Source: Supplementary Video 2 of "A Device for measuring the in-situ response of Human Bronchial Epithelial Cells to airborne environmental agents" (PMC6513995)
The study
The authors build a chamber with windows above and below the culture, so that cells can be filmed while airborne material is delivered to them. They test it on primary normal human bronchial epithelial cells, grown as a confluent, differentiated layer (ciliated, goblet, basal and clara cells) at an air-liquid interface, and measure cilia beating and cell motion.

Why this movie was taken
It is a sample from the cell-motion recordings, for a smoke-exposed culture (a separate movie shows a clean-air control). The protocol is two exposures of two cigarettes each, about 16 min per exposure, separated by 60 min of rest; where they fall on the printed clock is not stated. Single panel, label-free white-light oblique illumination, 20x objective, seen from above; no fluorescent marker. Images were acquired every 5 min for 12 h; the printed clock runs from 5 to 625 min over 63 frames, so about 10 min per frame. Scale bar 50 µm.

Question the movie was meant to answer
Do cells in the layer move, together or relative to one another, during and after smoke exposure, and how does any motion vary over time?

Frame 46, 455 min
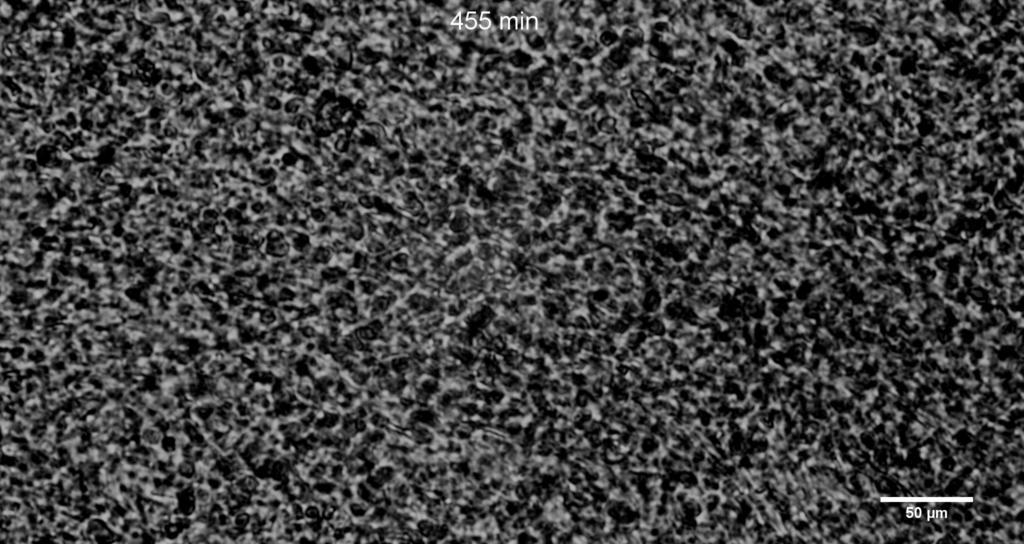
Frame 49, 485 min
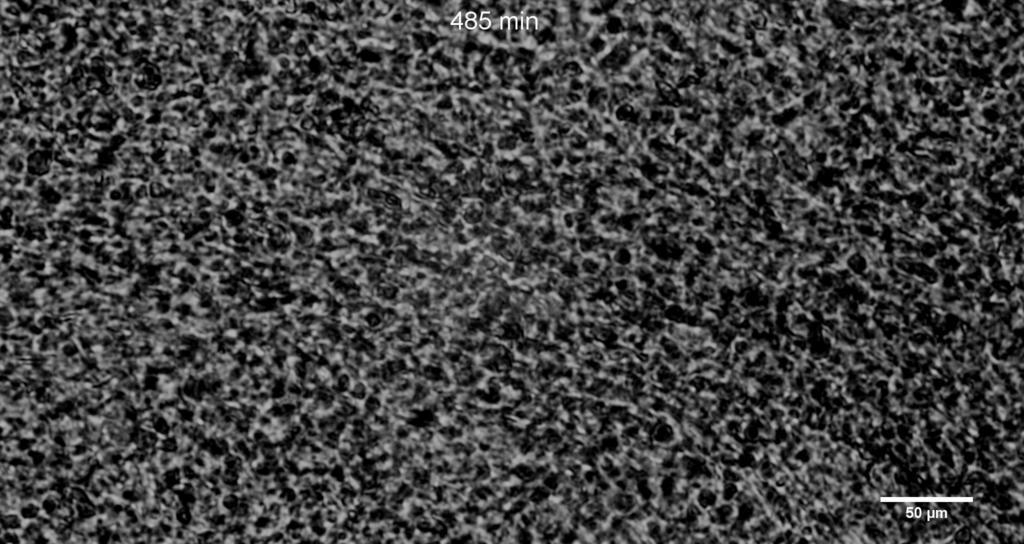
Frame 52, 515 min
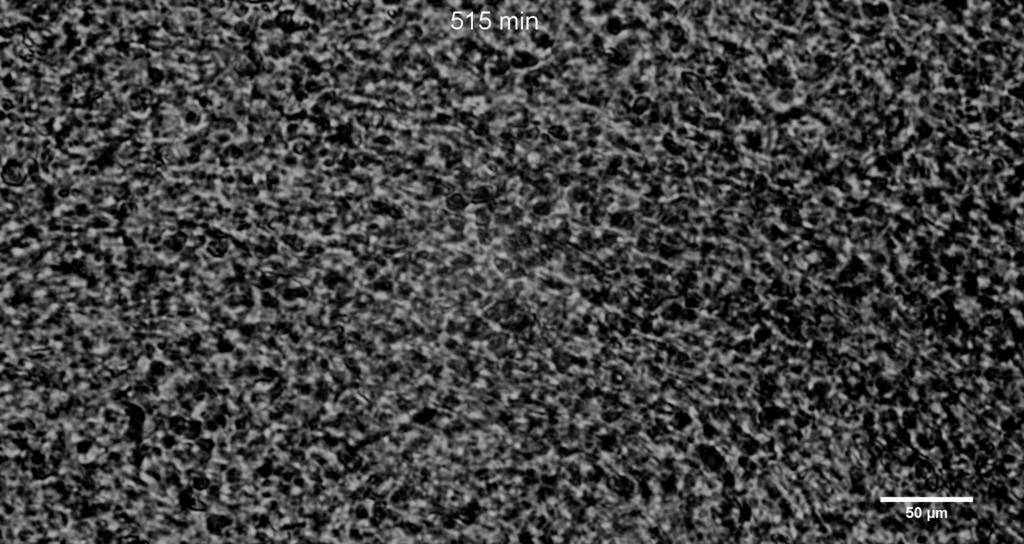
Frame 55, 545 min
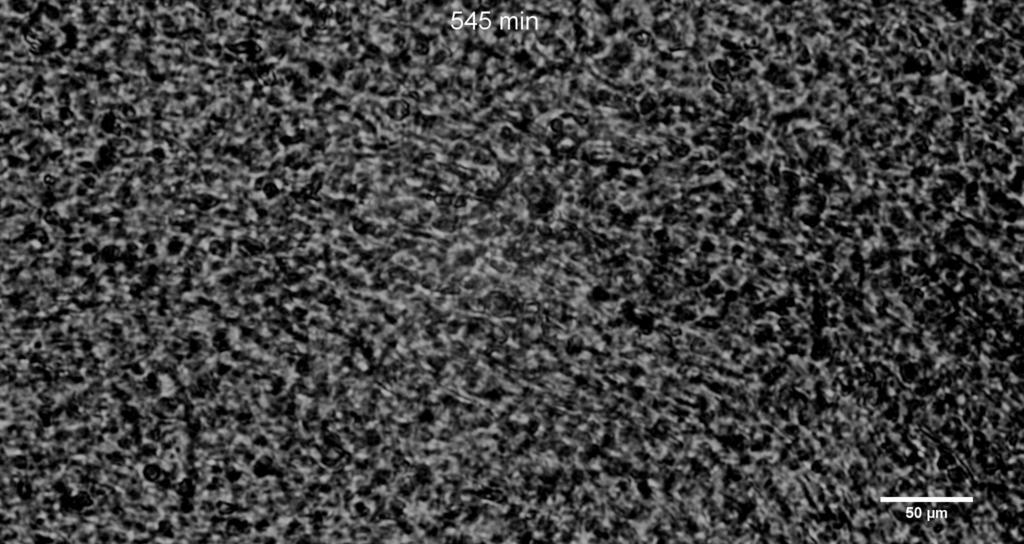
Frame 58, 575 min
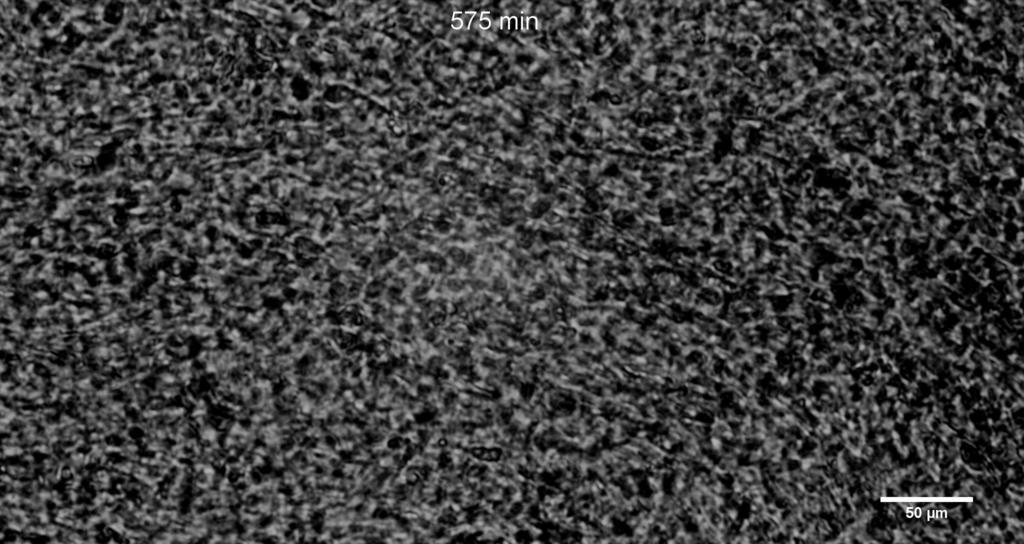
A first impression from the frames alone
Trailing tissue reverses and converges, and the reversed zone advances through a confluent sheet while the leading side keeps going. From the notes' motion measurements: backward motion starts as a few regions at 455 min and covers about a fifth of the trackable layer by 515-545 min. Its pace climbs from about 0.2 to 0.6-0.9 µm/min, faster than any forward motion in the movie, while the leading side holds 0.43-0.5 µm/min on its old heading. The zone shifts tens of micrometres toward the front, and a strip at the far rear resumes forward motion behind it. Motion converges from its flanks. Established knowledge: junction-linked epithelia can relay contraction and carry velocity waves. Inference: a contraction or recoil passed from cell to cell, perhaps after traction failed in stretched tissue. A large swirl entering the field, or tissue sinking toward a fold or dome, could give a similar pattern. A simple stage shift cannot produce two opposed flows.

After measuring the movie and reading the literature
Part of a moving airway-cell sheet turns back
In one smoke-exposed airway culture, about six hours after the second exposure, the rear part of the migrating cell sheet turned round and moved backward for about 90 minutes, in a zone that crept forward, while the front kept going.

The cause of this event is untested: there is one smoke culture, one focal plane, and no height, force or signalling data. The motion itself is real, with limits on its late speeds.

For seven hours the sheet drifts almost as one, up and to the right. Its trailing part then slows, and at 455 min some of it begins to move backward. Nearly a third of the image texture is fixed in place and pulls ordinary tracking toward zero. In my first analysis this produced a convincing but largely false wave of arrest. With the fixed texture subtracted, no vector pointed backward in the pairs sampled before 455 min; then 9 of 427 did at 455 min, 85 of 351 at 505, and none of 289 at 565. Median backward speed rose from 0.11 to 0.55 µm/min by 505 min, while the right side kept 0.44-0.50 µm/min on its old heading. Higher late speeds fail a two-step check, which falls from 92% agreement to 17%, so I do not rely on them. The backward zone's median position moved from 67 to 159 µm by 505 min, and tissue behind it crept forward. Implanted shifts are recovered. The authors' own vector movies draw the same reversal. The control culture shows none.

The first reader's 'converges' is half right. Tissue flows in from both flanks, but inside the zone it is stretched along the long axis by a similar amount, so area barely changes before the unreliable frames, and rotation is about as large as the squeeze. That weakens a relayed contraction. Recoil should fade, not speed up. Backward tissue does meet forward-moving tissue at a narrow line, without visible compaction. A fold or sliding of layers there is my preferred reading, at about even odds; the edge of a large swirl is the main alternative.

The paper plots a late rise in relative motion in both smoke cultures, 6-8 h after the second exposure, and its vector movies show the reversal, but no text I read describes it. Overlapping authors report swirls and faster motion in smoke-exposed airway layers; MDCK strips show waves running back from a free edge. What is left as new is narrow: one absolute reversal in an advancing zone in one airway culture. The 5-min images, the second smoke culture and height imaging would decide what it is.

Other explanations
1. Edge of a large swirl or a saddle in ordinary unjammed flow (about 22%). For: curl 8-14 %/h in the zone and near-zero area change at 465-505 min; swirls reported in this system. Against: strain (27-31 %/h) is about twice the rotation at 465-495 min; inflow from both flanks.
2. Contraction relayed from cell to cell, the first reader's inference (about 15%). For: the zone advances into forward-moving tissue. Against: area change inside the zone is near zero until the unreliable frames; no force data; one pass only.
3. Passive recoil after traction failure (about 6%). For: stretched tissue ahead. Against: speed rises over about 50 min instead of decaying.
4. Optical or matching artefact, or a moving surface layer over a still one (about 12%). For: match quality falls to 0.33 and late frames fail the two-step test; one focal plane; the fixed pattern's source is unknown. Against: opposed flows in the same frame, robust to how the pattern is removed, two-step consistency 86-92% at 465-475 min, authors' PIV shows the same reversal. A pure stage shift is excluded.

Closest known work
Nearest opened: PMC8919336 (passages; shares authors): smoke-exposed and COPD airway layers unjam, with higher speed, longer correlation length and swirls, same system. Left as new: the absolute reversal of part of a coherent sheet, in a zone that advances; not described in passages read. PMC6513995 (source, opened): plots the late rise and draws the reversal but does not describe it. PMC7542457 (passages): compressed bronchial layers unjam, elongate and move in packs; no reversal in passages read. PMC5990758 (passages): MDCK velocity waves of about 10 µm/min running back from a free front, a reversal only in the frame of the mean flow; here no free edge in view, reversal absolute and seen once, zone moves with the original heading. Not opened, abstracts only: PMC7075903 (swirl-like correlations from persistent motility), PMC7026004 (irradiation unjamming), PMC10151827 (basal cell elongation), PMC4109844 (coordination waves in wound migration).

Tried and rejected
Plain tracking without pattern removal: reversal seen, speeds low, false arrest late. Sheet-wide arrest front at 2.6-2.9 µm/min: rejected, since with the pattern removed the right side still moves at 0.34-0.48 µm/min at 545-605 min. Strain and parcel tracks from the uncorrected field, which had suggested convergence clearly exceeding rotation: superseded by a check, which does not. Compaction at the sink: looked for, not found. Focus step: none. Eye tracking of cells: ambiguous at 10-min spacing. First dense tracking returned nothing.

